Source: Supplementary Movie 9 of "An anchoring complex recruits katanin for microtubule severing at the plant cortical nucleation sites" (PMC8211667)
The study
The authors film fluorescently tagged proteins in living Arabidopsis thaliana cells, which have no centrosomes, to study how new microtubules are formed, held and released at the cell cortex. They examine Msd1 and Wdr8, whose relatives in yeast and animals help anchor microtubules, and the microtubule-severing enzyme katanin.

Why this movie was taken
It compares Msd1a with the microtubule-nucleating complex at close range. It shows a small area of the cortex of a wild-type hypocotyl (seedling stem) epidermal cell, from a 3-day-old dark-grown seedling. Green is MZT1-GFP, a component of the gamma-tubulin ring complex, which nucleates microtubules. Magenta is Msd1a-mCherry. Microtubules themselves are not labelled. It is a single merged panel from a confocal microscope, with the two colours excited one after the other. Frames are 2.5 s apart, and the printed clock runs from -10.0 to 65.0 s. Where drawn, a blue triangle marks MZT1-GFP and a white arrowhead marks Msd1a-mCherry. Scale bar 2 µm.

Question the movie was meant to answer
Where and when is each of the two labels seen at the cortex, and how do they relate in position and time?

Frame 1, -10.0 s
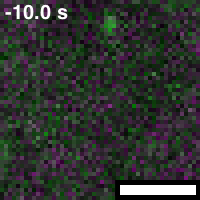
A hypocotyl epidermal cell builds its cortical microtubule array without centrosomes. Instead, gamma-tubulin ring complexes are scattered over the inner face of the plasma membrane. In other work on this array, complexes arrive from the cytoplasm, dock mostly on the sides of existing microtubules and template new ones, either as branches at about 40 degrees or parallel to the mother. Katanin then often cuts the daughter free at its base, and the complex leaves (PMC10095862). MZT1-GFP, a small subunit of the complex, reports where a nucleator sits. Msd1a-mCherry reports a protein whose yeast and animal relatives, working with Wdr8, help anchor microtubule minus ends. The test is whether Msd1a arrives with the nucleator, joins it later or stays elsewhere, and which departs first. Because microtubules are unlabelled, nucleation and severing cannot be seen directly.

At this moment most of this patch of cortex, only about 5 µm across, holds no clear nucleation site. One compact MZT1 focus stands out near one edge. It could be a docked complex or one only touching the cortex, and a single frame cannot tell these apart. Msd1a forms no distinct focus there or elsewhere; its signal is indistinguishable from diffuse protein and detector noise. The negative clock suggests that the event chosen as time zero is still to come.

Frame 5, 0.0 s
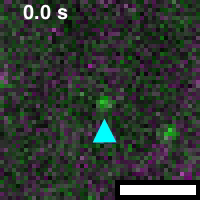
A nucleating complex has just reached the middle of this patch of cortex, and this arrival sets time zero. The marked MZT1 focus is absent at -2.5 s and compact and bright at 0.0 s, so it appeared within one frame interval. That speed fits capture of a preassembled gamma-tubulin ring complex from the cytoplasm better than slow build-up of subunits on the membrane, though whether it has docked on an unlabelled microtubule is a guess.

Other MZT1 foci came and went during these 10 s, several seen in only one frame, as expected if complexes often touch the cortex or drift through the focal plane without being held. The focus seen at -10.0 s was one of these, gone by -7.5 s. A second focus, nearer the patch's edge, has kept its place since -2.5 s.

Msd1a shows no distinct focus at either site, so no detectable Msd1a accompanies the marked nucleator's arrival.

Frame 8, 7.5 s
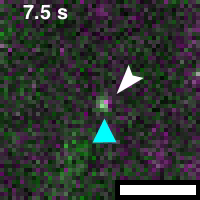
Msd1a has now joined the nucleating complex at the marked site, several seconds after the complex arrived. The MZT1 focus holds its position throughout these 7.5 s, so the complex is retained at the cortex rather than drifting past. Msd1a signal begins to overlap it faintly at 5.0 s and is clear at 7.5 s, where the authors first mark it. The two peaks lie only about 0.1 µm apart, below the resolution of the microscope, so they count as one site.

This order argues against Msd1a travelling in with the complex, at least in detectable amounts. More probably, Msd1a is recruited from the cytoplasm once the complex is held or has begun nucleating, perhaps by recognising a new minus end, which cannot be seen here.

The neighbouring MZT1 focus lasted from -2.5 to 2.5 s and was gone by 5.0 s without visibly gaining Msd1a. Retention and Msd1a recruitment may therefore be linked, but two sites cannot show which causes which.

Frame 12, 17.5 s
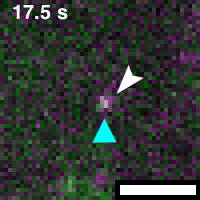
The nucleating complex and Msd1a stay together at the marked site, so Msd1a's arrival was the start of a sustained association rather than a brief encounter. Both signals are present in every frame from 7.5 to 17.5 s and neither leaves the spot. The complex has now been held for at least 17.5 s, far longer than its short-lived neighbours.

The balance between them shifts: Msd1a is brighter at 15.0 and 17.5 s than at 7.5-12.5 s, while MZT1 is dimmer in the same two frames. Opposite changes are not what a common focus shift would give, so more Msd1a is probably gathering at the site. With so few fluorophores, the MZT1 dimming could be flicker and is not yet evidence of departure.

The site may hold a new minus end, with Msd1a tethering it to the complex. In other work, Msd1-Wdr8 keeps daughter microtubules attached to their nucleators (PMC10095862). Staying put does not by itself show this, and whether a microtubule is growing remains unseen. Elsewhere, diffuse MZT1 shifts about without settling into a held focus, and an Msd1a patch about 2 µm away at 17.5 s lacks matching MZT1; both are probably cytoplasmic.

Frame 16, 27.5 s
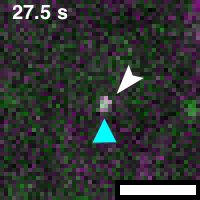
The nucleating complex and Msd1a remain held together at the marked site, with both present in every frame to 27.5 s. The complex has now stayed in place for at least 27.5 s, and Msd1a has been with it for about 20 s. MZT1 is clear again from 20.0 to 27.5 s, so its weakness at 15.0-17.5 s was flicker and not the start of departure. Msd1a peaks at 20.0 s, at nearly twice its 7.5-12.5 s level, and then eases by about a quarter by 27.5 s. Its build-up has therefore probably ended, and a small number of bound molecules, perhaps exchanging with the cytoplasm, would fit.

In other work on this array, complexes that nucleate stay longer than those that do not. This one is therefore probably active, with an anchored daughter microtubule not yet released, although neither can be seen.

An MZT1 patch appears near the edge at 27.5 s without matching Msd1a; one frame cannot show whether it is held. Conversely, a faint blurred Msd1a patch about 2 µm from the marked site at 25.0 and 27.5 s lacks matching MZT1, so Msd1a signal is not confined to detectable nucleators.

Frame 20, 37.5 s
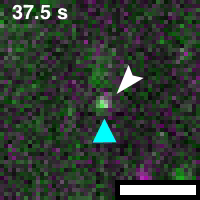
The nucleating complex is still held at the marked site with Msd1a beside it. Both signals overlap in every frame to 37.5 s, so the complex has now been retained for at least 37.5 s and Msd1a for about 30 s. Msd1a is weak at 30.0 and 37.5 s but strong at 35.0 s, so it is flickering and not yet visibly leaving first. If a daughter microtubule is attached, it has probably not been released, though severing cannot be seen.

Unmarked MZT1 behaves differently: the edge patch from 27.5 s is gone by 30.0 s, diffuse patches near the marked site shift between frames, and a new MZT1 focus appears near the patch's edge only at 37.5 s, as cytoplasmic or briefly touching complexes would.

The blurred Msd1a patch about 2 µm away is clearer now, at 30.0, 35.0 and 37.5 s. It shifts slightly and lacks matching MZT1; the new MZT1 focus lies about 1 µm from it. This could be protein on a passing compartment and not at the cortex.

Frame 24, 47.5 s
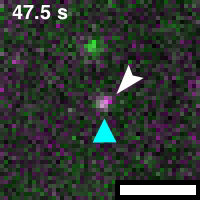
The nucleating complex and Msd1a stay together at the marked site through 45.0 s, but by 47.5 s the MZT1 signal has weakened while Msd1a remains clear. The complex has now been retained for about 47.5 s and Msd1a for about 40 s. MZT1 is strong from 37.5 to 45.0 s, so the drop is confined to one frame. A similar dip at 15.0-17.5 s reversed, so this could be flicker or the start of the complex leaving before Msd1a. Msd1a tends to peak slightly to the same side of MZT1, but by less than 0.1 µm, too small an offset to separate two sites or exclude channel misalignment.

About 1.5 µm away, another MZT1 focus appears at 47.5 s, where only diffuse signal was visible at 45.0 s. It has no distinct Msd1a, as at the marked complex's arrival, but may be only a brief visitor. The blurred Msd1a patch is gone by 40.0 s, unlike the persistent Msd1a at the nucleator.

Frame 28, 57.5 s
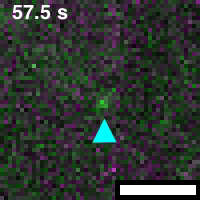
Msd1a has now left the marked site while the nucleating complex is still there. Both overlap through 55.0 s, Msd1a still clear, but by 57.5 s only MZT1 remains, about as bright as at 52.5-55.0 s, and the authors have dropped the Msd1a marker. Msd1a was therefore held for about 50 s, joining after the complex and departing before it. It has fallen to background, well below its earlier dips. The loss within one frame interval suggests near-simultaneous release more than gradual bleaching, and a focus shift should also have dimmed MZT1.

Msd1a's binding probably depends on something beyond the complex itself, such as an attached minus end or a partner like Wdr8. In other work, Msd1-Wdr8 brings katanin to nucleation sites (PMC10095862), and in a companion movie with labelled microtubules, Msd1a disappears as the daughter's base comes free. Its loss here could mark such a release, but no microtubule is visible.

MZT1 stayed low at 50.0 s and partly recovered by 52.5 s, so the dip at 47.5 s was not the complex leaving first. The neighbouring focus was gone by 50.0 s, and another appeared only at 52.5 s; neither visibly gained Msd1a, again consistent with brief visits.

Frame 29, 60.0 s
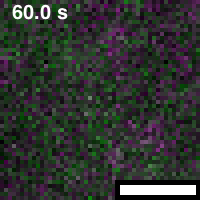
The nucleating complex has now left the marked site too, ending a stay of about 57.5 s. The compact MZT1 focus of 57.5 s has sunk into the background by 60.0 s, and the authors have dropped its marker. Msd1a is still absent there, which supports a real departure at 57.5 s over flicker. The order is therefore MZT1 first in and last out, although the lag at departure rests on a single frame.

One upstream event may have removed both. In other work on this array, complexes return to the cytoplasm after katanin frees the daughter microtubule and stay attached when katanin is missing (PMC10095862), so this could be such a release, but neither microtubule nor cut is visible. Loss of Msd1a is unlikely by itself to have loosened the complex: in a companion movie of cells, complexes in msd1a msd1b tend to stay at the cortex longer than in wild type. No MZT1 focus is seen moving away, so dispersal into the cytoplasm is more likely than sliding along the cortex.

Loose Msd1a patches about 1.5 µm away lack clear MZT1 foci and are probably cytoplasmic.

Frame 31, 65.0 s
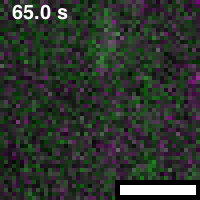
The marked site stays empty, so the nucleating complex and Msd1a have really left. Neither forms a focus there at 62.5 or 65.0 s, whereas both signals only dimmed, without vanishing, during the earlier flicker. Empty frames now support Msd1a's loss at 57.5 s, but its lead over MZT1 is still only one frame.

The cortex can still capture complexes: about 2 µm away, MZT1 is faint at 60.0 s, compact at 62.5 s and weaker at 65.0 s, with no distinct Msd1a. Its fate lies beyond the movie, but its presence argues against focus loss or general bleaching emptying the marked site. Elongated diffuse MZT1 with a little Msd1a at 65.0 s is probably cytoplasmic.

At this one site, then, MZT1 arrived first, Msd1a joined 5-7.5 s later, and Msd1a left just before MZT1. This fits the role proposed in other work, in which Msd1-Wdr8 tethers the daughter's minus end to an already docked nucleator and then recruits katanin to release it (PMC10095862). It does not show that Msd1a keeps the nucleator itself at the cortex, and anchoring, nucleation and severing remain inferences without labelled microtubules.

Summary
Arabidopsis cells lack centrosomes, so gamma-tubulin ring complexes start microtubules from sites scattered over the cortex. In other work, complexes that dock and nucleate hold the new microtubule's minus end until katanin cuts it free, then leave (PMC10095862). This movie follows one complex through a full stay.

MZT1 appeared at the marked site between -2.5 and 0.0 s, fast enough to suggest capture of a preassembled complex. Msd1a overlapped it faintly at 5.0 s and clearly at 7.5 s, and brightened to about 20.0 s. The two then stayed together without visible displacement until 55.0 s, both flickering in brightness. Msd1a was gone at 57.5 s and MZT1 at 60.0 s, and the site stayed empty to 65.0 s. Other MZT1 foci came and went within a few frames without distinct Msd1a.

Msd1a therefore behaves like a factor recruited to an already docked complex. Other work suggests that it tethers the daughter microtubule's minus end there and later brings katanin (PMC10095862). Nucleation, anchoring and severing were not visible.

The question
At the marked site, Msd1a and MZT1 occupy the same spot within the microscope's resolution (less than about 0.1 µm apart), but for different periods. MZT1 arrives first (0.0 s), Msd1a joins 5-7.5 s later, both remain for about 50 s, and Msd1a disappears (57.5 s) one frame before MZT1 (60.0 s). Elsewhere, MZT1 foci are brief and lack distinct Msd1a, and loose Msd1a patches lack clear MZT1 foci.

The movie answers this clearly for co-localisation and arrival order (0.0-7.5 s), but only partly for departure order: at 57.5 s Msd1a is at background while MZT1 is clear, yet this lead is a single frame (55.0-60.0 s). One site cannot show that the order is general or what Msd1a does.

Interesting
First, only the long-lived complex visibly gained Msd1a. The simplest idea, that Msd1a holds the complex at the cortex, is doubtful: in a companion movie, complexes in *msd1a msd1b* tend to stay longer than in wild type. Long stays may simply allow time for recruitment, or nucleation may bring both. Confidence is low, with one retained site here and one cell per genotype there. Comparing MZT1 dwell times with and without Msd1a at many sites, and in *msd1* and *wdr8* mutants, would test this.

Second, the 5-7.5 s delay suggests that Msd1a recognises something that follows docking, such as an activated complex or a very short new minus end. In a companion movie with labelled microtubules, Msd1a is on the mother about 4 s before the authors mark the daughter's tip, so a long daughter is not needed. I am fairly sure of the delay here, unless early Msd1a was below detection, but its cause is a guess. Three-colour imaging with labelled tubulin would show whether Msd1a arrives before or after microtubule growth begins.

Third, Msd1a vanished within one frame interval, just before the complex. One severing event could remove both, as in the companion movie where Msd1a is lost as the daughter detaches. Confidence that Msd1a led here is moderate, and that severing caused it low. Faster imaging with labelled microtubules and katanin, and in a katanin mutant, would test this.

